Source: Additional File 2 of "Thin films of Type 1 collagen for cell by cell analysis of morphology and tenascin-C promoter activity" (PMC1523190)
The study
The authors grow mouse NIH3T3 fibroblasts on thin, uniform films of collagen or fibronectin and use automated microscopy to measure, in each cell, its spread area and the activity of the promoter of tenascin-C, an extracellular matrix protein.

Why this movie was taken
Most measurements in the paper come from cells fixed 24 h after plating, so live cells were also followed, without quantification. The cells are a clonal line carrying TN-1/pd2EGFP-1, in which a 4.1 kb tenascin-C promoter fragment drives a destabilised GFP (reported half-life 2 h); brighter GFP means more reporter. They sit on a fibronectin film at 37°C. Single greyscale panel, apparently GFP fluorescence, though the caption does not name the channel. Filming began at least 2 h after seeding, with one image every 5 min; the printed clock runs from 0 to 375 min. Three cells are outlined in several frames for ease of viewing. No scale bar is given.

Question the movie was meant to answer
How do the spread area and the GFP brightness of individual cells behave over about 6 h, compared with the differences between cells?

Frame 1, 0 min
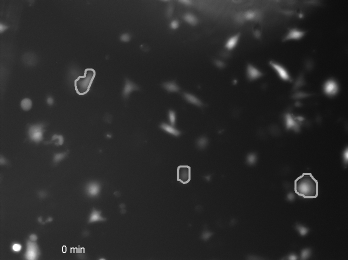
Mouse fibroblasts from a single clone are settling on fibronectin, which they grip mainly through integrins. Integrin adhesions connect to actin, which pushes the cell edge outward and lets myosin pull against the film, so spread area reflects the balance of protrusion, adhesion and contraction. In other work, adhesion and actin tension, along with serum and growth factors, influence tenascin-C transcription. Here the promoter fragment drives GFP with a half-life of about 2 h, so brightness reports the balance of synthesis and decay over the past few hours, not instantaneous promoter firing. The film asks whether each cell keeps its own area and GFP level, or drifts through the population's whole range.

At least 2 h after seeding, the cells are at mixed stages of attachment: some are still compact and round, others are already spindle-shaped or triangular, having polarised. GFP ranges from barely above background to very bright. Of the outlined cells, the one with a small neighbour beside it is broad and bright, while the other two are dimmer. Shared ancestry makes large genetic differences unlikely, so the spread is probably regulatory, perhaps linked to cell cycle or history. Rounded cells are also thicker, which raises their apparent brightness without extra promoter activity.

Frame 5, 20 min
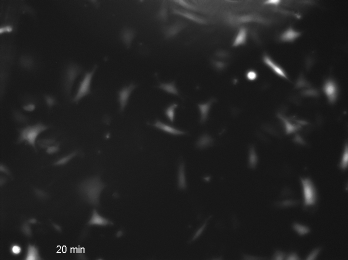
Most cells are still polarising on the fibronectin. All three outlined cells have lengthened along one axis: the two dim ones are now slender, and the broad bright one has become a narrow column. Probably actin-driven protrusion and new integrin adhesions at the ends extend the cell while actomyosin draws in the flanks. Elongation therefore need not mean a larger area, and some blurred outlines partly reflect focus.

One cell does the opposite. The triangular fibroblast beside the long, bright spindle stays spread through 10 min, then by 15 min has pulled in its corners into a compact, very bright body, which is a smooth sphere by 20 min. Its brightness jumps within 5 min, too fast for transcription, translation and GFP maturation, so existing GFP has been gathered into a thicker cell. Rounding before mitosis is likely, since adhesions are disassembled and the cortex stiffens then, but detachment or early death could look alike; two daughters would settle it.

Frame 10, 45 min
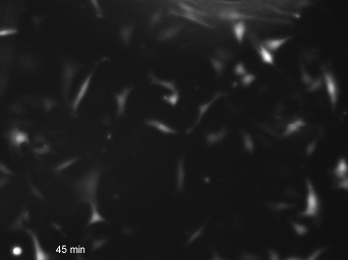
The rounded cell was in mitosis: it is still a sphere at 25 min, lengthens at 30, and by 35 is two similar-sized bodies joined by a thin bridge. An actomyosin ring probably pinched it between separated chromosome sets. By 45 min the daughters are broader and much dimmer, presumably re-forming integrin adhesions and flattening. With a 2 h half-life, only about 6% of GFP would decay in 10 min, so the fading mostly reflects thinner cells. Both inherit similar GFP, so they start alike. Division therefore resets area quickly while GFP content carries over.

The broad star-shaped cell at the opposite side has pulled in its arms and brightened by 45 min, perhaps also entering mitosis. The other sphere, in the lower corner, stays round, so rounding alone proves nothing.

Elsewhere, a central triangular cell draws out into a long bipolar form, and the bright column becomes a wedge with a broad base, yet bright and dim cells largely keep their rank.

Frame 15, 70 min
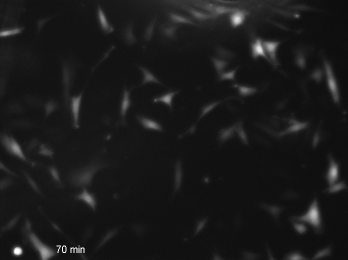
The two daughters are returning to interphase shape: still compact at 45 min, they stretch into spindles by 55–60 min, then draw apart, and by 70 min one sits against a neighbouring cell. Integrin adhesions have probably re-formed, letting actin protrusion and myosin traction work on the film again. The daughters remain similarly bright, as expected from shared GFP.

The star-shaped cell that had contracted re-extends into a single spindle without dividing, so my suggestion that it was entering mitosis was wrong; it was probably a contraction cycle. A wedge-shaped cell near the upper edge has now become rounder and brighter, but its fate is open.

The upper outlined cell shifts its body to one end, leaving a long thin tail, probably still anchored by old adhesions. The bright outlined cell broadens into a triangle, while the dim central one barely changes. Shape therefore varies within minutes, while these cells keep their bright or dim rank; 25 min is too short to test promoter stability.

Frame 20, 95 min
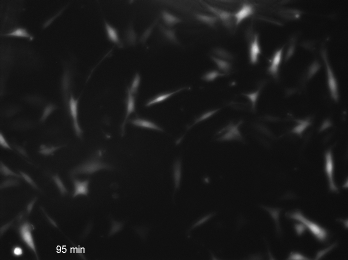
The fibroblasts keep swapping arms, switching between multipolar and bipolar forms as protrusions compete. A three-armed cell in the middle loses one arm within about 5 min, then stretches more slowly into a long spindle. This fits abrupt adhesion release under myosin tension followed by steady actin-driven extension. Another cell nearby does the reverse, going from wedge to three-pointed. The bright outlined cell turns from triangle to long oblique band, mostly between 80 and 85 min, while the dim central one hardly changes.

The rounded cell near the upper edge re-spreads by 80–95 min with no visible division, so it probably contracted temporarily. Two bright cells that had been touching separate into spindles, while two dimmer ones draw together and line up end to end, though contact need not mean junctions.

Bright and dim cells still broadly keep their rank. By 95 min, decay alone would have removed roughly 40% of the starting GFP, so bright cells are probably still making it, although changing thickness prevents a firm estimate.

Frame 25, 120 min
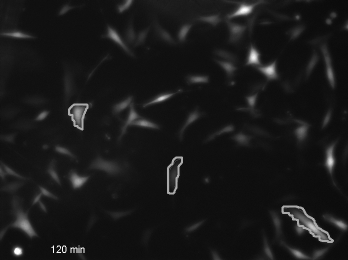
The fibroblasts keep remodelling their shape, and many now gain GFP. The upper outlined cell broadens one end and sprouts a short side arm by 115 min, probably an actin-driven protrusion, while its tapered opposite end and its long thin strand both remain anchored. Its outline at 120 min covers only the brighter body, so the compact wedge understates how far this cell still reaches. The four-cornered cell loses a corner by 110 min, while the bright outlined band and dim central cell keep their overall shapes.

Contacts also turn over: the two dimmer cells aligned end to end lose that arrangement as one contracts and swings crosswise, and two bright spindles become triangles meeting tip to tip.

Near the upper corner, a dim cell rounds at about 100 min, is a sphere from 105 to 115, and is two smaller, similar spheres by 120. This suggests another division, though flattening daughters must confirm it; the sphere also shifts between images, so a drifting pair could look alike.

One GFP half-life has now passed, yet light summed over the field is roughly a third above its early level, and over the upper outlined cell nearly half above. Steady small debris does not brighten, so the lamp is an unlikely cause; the cells are probably making GFP faster than it decays.

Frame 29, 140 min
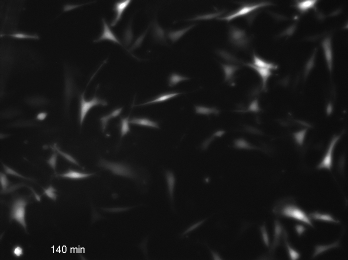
The two dim spheres near the upper corner behave as daughters of a second division. They touch again at 125-130 min, then flatten by 135 into two small, dimmer, elongating cells. Their combined GFP barely changes between 120 and 130 min, so the split shared existing protein. Spreading on re-formed integrin adhesions, beginning about 15 min after the sphere became two, makes drifting debris unlikely.

The bright outlined fibroblast switches from a long band to a migratory shape. From 125 to 140 min it draws in its trailing end and gathers its body, while a broad, faint fan spreads ahead, probably an actin-driven lamella pulling on new adhesions as myosin retracts the rear. A neighbour's tip closes on its rear.

A small spindle on the left shortens steadily to a nearly round body by 140 min. Its summed GFP also rises, so concentration is not the whole cause; a focus change or new synthesis could add to it.

The upper outlined cell lengthens its arms into a Y shape by 135 min, with its thin strand still attached. The two bright tip-to-tip cells press together by 140 min; overlap is likelier than fusion. The dim central cell stays slender and dim, so the outlined cells keep their GFP rank.

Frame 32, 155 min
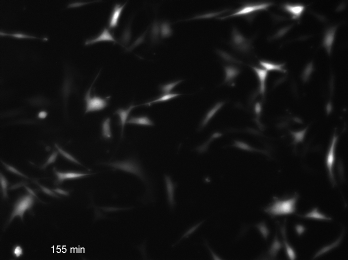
The bright outlined fibroblast finishes a migratory step. It releases its trailing end, whose tapered tip shortens by 145 min and is absorbed by 150, while the body fills the region where the faint fan had spread. By 155 min it is a compact polygon with new short corners and a clear gap from its neighbour. Myosin contraction probably detached the rear integrin adhesions. The upper outlined cell also draws in its arms and brightens by 150 min, yet keeps its thin process, so strands can stay anchored while the body contracts. Its GFP summed over the whole cell rises by roughly a quarter to a third between 135 and 155 min. Compaction alone should leave that total nearly unchanged, so this cell is probably accumulating GFP.

The two pressed-together bright cells slide into distinct bodies, supporting overlap over fusion. Near the centre, a short bar becomes an oblique spindle within 10 min, while a neighbour loses a long side process. A dim cell near the upper edge rounds up, its fate open.

The dim central cell barely changes in shape and stays dimmest of the three. The small cell that rounded on the left remains a compact sphere.

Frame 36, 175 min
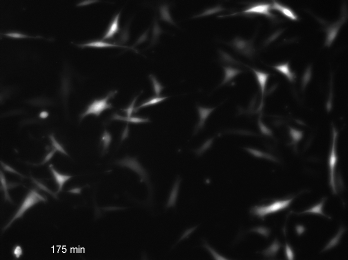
The fibroblasts keep redistributing protrusions without changing GFP rank. The bright outlined cell, which had just compacted, stretches into an oblique spindle, mostly by 165 min. The upper outlined cell withdraws its long thin process between 160 and 165 min, then sends arms from opposite ends, so that strand was a temporary anchor. The dim slender cell only tilts slightly.

Near the centre, the oblique spindle stretches further by 160 min, then bulges at one side by 165 and becomes a triangle, its long tip fading. Probably a new actin-driven side protrusion gained adhesions while myosin pulled in the tip. The two bright cells separate, and a dimmer cell slides away along its neighbour's extended tail.

A very bright cell near the upper edge compacts at 160–165 min, then elongates by 170 without visibly dividing. The dim cell rounded there at 155 also re-extends, with no clear division. Two isolated spheres stay round. The one on the left was a spindle until about 115 min, so it withdrew its attachments rather than failing to form them, and its steady GFP argues against leakage.

Decay alone would now leave about 36% of starting GFP, yet the field's summed light is roughly half above its early level, so synthesis is probably outpacing decay.

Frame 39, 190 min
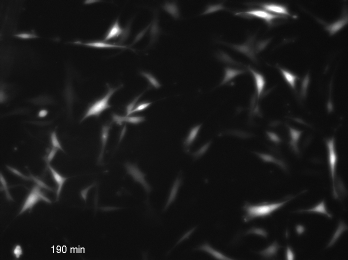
The fibroblasts are turning shape changes into movement. The central triangle draws in its two upper corners by 180-185 min, stretches into a spindle, and by 190 has gathered its body toward the neighbour below. Probably myosin contraction released the integrin adhesions at those corners while the opposite end held. It brightens as it compacts, consistent with thickness rather than a promoter burst. Another cell separates from the bright triangle's long tail and shortens into an oval.

The bright outlined cell shifts its mass toward a broad, ragged end, leaving a tapered process behind, perhaps a new lamella and its tail. The two very bright cells near the upper edge slide from tip to tip to side by side. The dim central cell only narrows and lengthens.

The upper outlined cell smooths into a long spindle, and GFP summed over it is about three times its level in the first hour. It is stretched rather than rounded, so thickness cannot account for the gain; it has probably been making GFP well above its rate of loss. It began between the other two outlined cells in brightness and is now close to the bright one, so GFP rank is not fixed.

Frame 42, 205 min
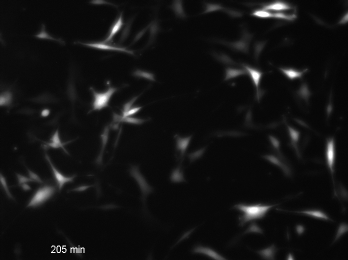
Several fibroblasts now pull in one end and start again in a new direction. The upper outlined cell, now one of the brightest left of centre, retracts its long lower tail by 200 min into a compact body, still tethered by thin processes that resemble retraction fibres, and by 205 min puts out a new short one below. Probably myosin contraction outran integrin adhesion at the rear. The dim hook-shaped cell beyond it rounds at 195 min, then extends into a spindle within 10 min.

Near the centre, the slender dim outlined cell collapses into a compact polygon, so its steady shape was not fixed, though it remains dim. The bright outlined cell advances its broad end and becomes triangular while its tail fades, and stays very bright.

Two touching cells on the left come to overlap, with crossed processes, and look briefly brighter where they stack. The saturated sphere in the lower corner, unchanged for more than 3 h, loses most of its light between 190 and 200 min and leaves a faint ghost in the same place, without daughters. Loss of its contents, as when a dead or dying cell's membrane fails, fits better than simple detachment.

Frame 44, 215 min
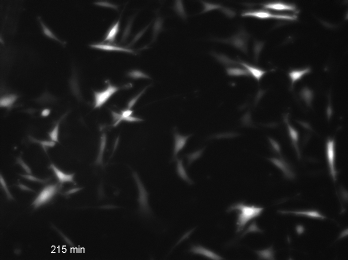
Crowded fibroblasts are sorting themselves out: where bodies had overlapped, they now slide apart. The crossed pair on the left resolves by 215 min into one upright cell and one lying crosswise below it, which supports overlap rather than fusion. The clumped dim cells below them draw out into separate spindles. In the star-shaped cluster, one cell stretches away along its own axis while its bright partner shortens into a compact, brighter body. Contraction, stacking over neighbours, or both could concentrate the light; mitosis is possible but unsupported so far.

Tail release continues elsewhere. The bright triangle right of centre loses its downward tail by 210 min, then lengthens along an upper arm, probably because myosin tension broke the old adhesions while another front kept its grip. The compact dim polygon near the centre re-extends into a spindle within 10 min, so its collapse was temporary, and it remains dim.

The bright sphere on the left stays round. Individual shapes are being rewritten, yet most cells keep their broad GFP level.

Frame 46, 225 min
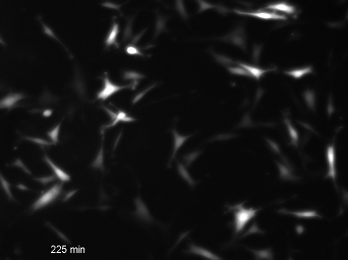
A bright fibroblast near the upper edge abruptly gives up its spread shape. It is still a long spindle at 220 min, but by 225 min it is a compact, intensely bright body with a short process on one side. Losing both long ends within 5 min points to adhesion release under actomyosin tension, and the jump in brightness is again too fast for new GFP. It could be entering mitosis, but earlier bright cells compacted and re-extended undivided, so its fate is open.

Two dim cells show slower, directional movement: each gathers its body toward a broad end and leaves a thinning tail, probably a lamella advancing as the rear is drawn in. The upper outlined cell sharpens into a three-pointed form, regaining protrusions after its contraction. In the star-shaped cluster, the departing cell clears its neighbours as a separate spindle, while its compact partner has not divided after 10 min, leaving contraction or stacking as likelier explanations.

Light summed over the field is now nearly twice its early level, and all three outlined cells are well above their first-hour totals. Immobile round debris has not brightened over the past 100 min, so the gain probably reflects GFP synthesis across the population during these hours after plating.

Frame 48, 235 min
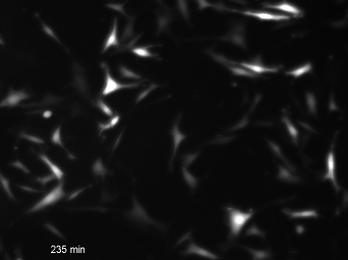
The fibroblasts in the star-shaped cluster uncross, showing that its bright centre was largely two stacked cells. At 230 min their arms still meet at one bright node, but the arm pointing away from the cluster is shortening. By 235 min two spindles lie nearly end to end. Neither rounded first, so sliding apart fits better than division.

The compact bright cell near the upper edge lengthens from 230 min into a dimmer, undivided spindle. Its collapse was therefore probably a contraction cycle, with existing GFP spread into a thinner body again.

Below the cluster, a dim cell loses its long tail within 5 min, leaving faint beads along the path, then rounds somewhat, as if its old integrin adhesions had failed under myosin tension. A small cell on the left parts from its neighbour and extends a thin process with a widened tip, probably actin-driven.

After nearly two half-lives, decay alone would leave about 26% of starting GFP, so sustained brightness strongly favours continuing synthesis.

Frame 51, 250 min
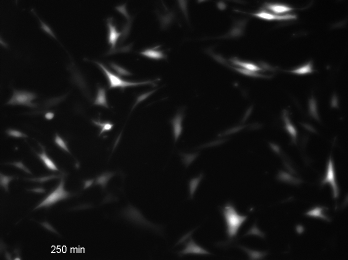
The upper outlined fibroblast is remodelling while strongly GFP-positive. It keeps its triangular form at 240 min, loses its lower corner by 245, then lengthens its two remaining arms through 250, probably because integrin adhesions gave way under myosin tension while the other ends held. Its body stays very bright even while stretched, and GFP summed over it is now at least three times its first-hour level. It began about half as bright in total as the bright outlined cell and now roughly matches it. Accumulated GFP, rather than thickness, must explain most of that gain.

Below it, the former cluster partners part: one broadens into a triangle, while the other condenses into a small, intense body trailing branched threads that resemble retraction fibres. Mitotic rounding or another contraction cycle remains possible; no division is visible. At the upper edge, a dim cell has become a small smooth sphere by 250 min, which is another candidate for mitosis.

The bright outlined cell loses its long side process and narrows. The dim outlined cell separates from its upper neighbour but stays dim, so its low GFP class persists through the shape change.

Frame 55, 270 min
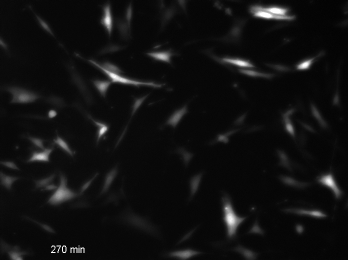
A dim sphere at the upper edge divides. It is smooth and round from 250 to 260 min, becomes two touching bodies by 265, and these draw apart by 270 with little change in combined GFP. An actomyosin ring probably pinched it, as in the first division. Near the centre, a dim spindle collapses into a sphere within 5 min, stays round through 260, and by 265–270 becomes two-lobed; it too may be dividing, although a neighbour lies across it.

The intense, compact fibroblast left over from the star-shaped cluster does the opposite. It broadens by 260 min and is a bent spindle by 270 without dividing, so this was a contraction cycle. It extends along the line of its upper-left thread, probably because surviving integrin adhesions guided the new protrusion.

The upper outlined fibroblast stretches into a long bow as its body thins. Its peak brightness eases, but GFP summed over the cell stays more than three times its first-hour level, so most of its gain is real GFP. The former cluster partner below it shifts upward and forms a triangle touching it.

Near the far edge, a bright spindle draws in its upper tail and broadens into a wedge. It stays clearly GFP-positive, so shape still changes faster than expression class.

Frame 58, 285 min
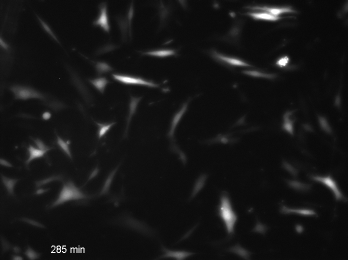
A bright fibroblast at the end of the row of spindles collapses in a new way. It is still stretched at 275 min, but by 280 it is a compact, intensely bright body with a knobbly surface, and it remains so at 285. The knobs resemble blebs, which form where strong actomyosin contraction pushes membrane away from the cortex. In apoptosis, caspase-cleaved ROCK1 drives such contraction and blebbing (PMC11139034), though transient detachment can also cause it. The earlier mitotic cells became smooth spheres, so mitosis is less likely here; re-spreading would argue against death. Its summed GFP rises by only about a fifth, so the flare mostly reflects concentrated protein.

The two bodies at the upper edge separate to several cell widths by 280 min and stay compact at 285, each holding roughly half of the sphere's GFP, as daughters should.

The upper outlined cell releases its long tail between 275 and 280 min, leaving faint beads, and shortens into a brighter spindle. The bent spindle below withdraws its upper thread, then grows a short arm opposite, so that thread guided it only briefly. Near the centre, two dim cells lengthen toward each other until they lie end to end, more gradually than those collapses.

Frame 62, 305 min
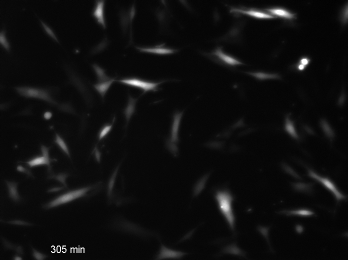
The bright, blebbing fibroblast becomes two bodies without re-spreading. It is still knobbly at 290 min, forms a large and a small lobe at 295, and by 305 is two smooth, adjoining spheres of more similar size. Division is possible, since mitotic cells can bleb too, but apoptotic fragmentation remains open. Remaining intense for only 10 min does not settle it: the upper-edge daughters also stayed compact until about 290 min, and the one that can be followed flattens and dims from 295. Near the centre, the dim two-lobed body flattens by 295 into faint, spread cells, with one more visible there than before, so it probably divided as well.

The large triangular cell to the lower left narrows into a spindle by 300 min, while a three-pointed neighbour loses corners within 5 min, probably through adhesion release under myosin tension. The paired cells near the upper edge slide from side by side to overlapping end to end. The bright outlined cell broadens one end and tapers the other.

The dim outlined cell stays dim, but the population is now losing GFP: summed light is about a third below its level near 225 min, and all three outlined cells have fallen. Synthesis has probably slowed below decay, although bleaching could contribute.

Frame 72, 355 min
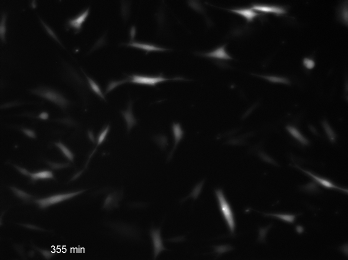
The paired bright spheres fail to spread: they draw together into one knobbly body by 320-330 min, then by 355 fade greatly without flattening or separating. Their combined GFP had stayed nearly constant since the collapse, then halves between 340 and 355. Decay alone would remove only about 8% in 15 min, and no spreading thins this body. Death, with GFP leaking out or being quenched, now looks likelier than division.

Living neighbours keep remodelling. The bright outlined cell draws in its broad end to become a symmetric spindle by 330 min. Two cells stacked beside the long bright spindle slide into separate bodies by 340. A small bright spindle appears to extend a slender process between 315 and 355 min until it meets a dim cell; probably actin growth advanced the tip, though an overlapping neighbour could own the strand.

Spread cells dim together: the field's summed light is now about half its level near 225 min. Decay with little new synthesis would produce roughly that fall over 130 min, so promoter output may have dropped across the population. Bleaching is also possible, since the immobile round body dims too. The bright and dim outlined cells nevertheless remain far apart.

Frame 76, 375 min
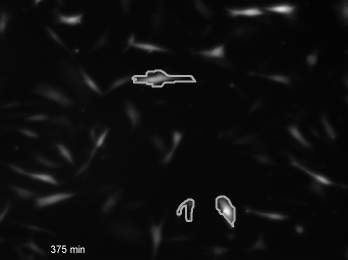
The fibroblasts end still rewriting shape while the population loses GFP. The dim outlined cell draws in its upper arm by 365 min, leaving a compact body with thin legs that become a hook, while the bright one shortens from a spindle into a wedge. The upper outlined cell dims only gradually, and its summed GFP by 370 min about equals that of the bright one, although it began with roughly half as much.

The small sphere on the left, round for more than 3 h, begins to lengthen at 360 min, is a short spindle by 365 and a longer, dimmer one by 375, probably by re-forming integrin adhesions. It does not divide, so prolonged rounding need mean neither mitosis nor death. By contrast, the suspected dying body fades further without spreading. Near the centre, a thin tail thickens at its tip, perhaps becoming a new front.

Decay alone would leave about 11% of the starting GFP, so cells must have made much of what remains during the film. The fall since about 250 min, however, is close to what decay alone would give, so little synthesis, or some bleaching, may mark the last two hours. Area wanders within minutes; the bright and dim cells keep about a tenfold difference.

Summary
Fibroblasts grip fibronectin mainly through integrins. Actin extends their edges and myosin pulls them in, so shape follows adhesion and tension, probably the drivers here. GFP reports promoter activity over a few hours, because protein made earlier decays with a half-life of about 2 h. At 0 min many cells were compact; by 120 min most were spindles or polygons. They then kept remodelling: tails often released within 5 min, while new arms usually extended more slowly. The bright outlined cell took a migratory step at 125–155 min. At least three cells rounded and divided (two bodies by 35, 120 and 265 min), and a fourth near the centre probably did (255–295). Other rounded cells re-extended undivided, one after more than 3 h as a sphere. One bright cell collapsed and blebbed from 280 min, then lost half its GFP between 340 and 355, probably dying. Compaction brightened cells too fast for new synthesis. Beneath that, summed GFP nearly doubled by about 225 min, then fell by more than half, while the bright and dim outlined cells stayed far apart.

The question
The movie answers this partly. Shape changes within minutes, but elongation is not area, so the outlines only suggest how area varies. GFP summed over a cell changes more slowly, but it does change: the bright outlined cell roughly doubled and the dim one rose by more than half by 200–250 min, then both fell back near or below their starting levels. These two still differed about six- to tenfold throughout, more than either varied. The upper outlined cell began between them, rose more than threefold and ended equal to the bright one, so rank is not absolute. Immobile debris did not show the rise, so synthesis probably caused it; the later fall is near the rate of decay alone, but bleaching could contribute. Saturation, touching neighbours and focus limit these totals, and outlines can miss dim thin edges, as at 120 min.

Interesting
1. Cells contract and re-spread without dividing (star-shaped cell, 45–70 min; upper-edge cell, 225–235; former cluster cell, 250–270). This could be a contractility cycle that lets cells reorient. I am confident of the events, not the cause. Imaging myosin and paxillin with a volume marker, with and without a ROCK inhibitor, would test it.

2. Daughters shared GFP about evenly in two divisions (35–70 and 265–285 min). Promoter state might also be inherited: in mouse embryonic stem cells, sisters have strongly correlated transcriptional activity (PMC6418128). Confidence is low here, because shared protein would look the same. Tracking sisters for several half-lives against unrelated pairs would separate the two.

3. GFP rose across the population until about 225 min and then declined. Spreading and tension could induce the promoter, since mechanical strain induces tenascin-C in fibroblasts through Mkl1 (PMC3933235), or a serum pulse at plating could. Confidence in the rise is moderate to high, and in its cause low. A constitutive red protein, with MS2 imaging of transcription, would separate promoter activity from bleaching.

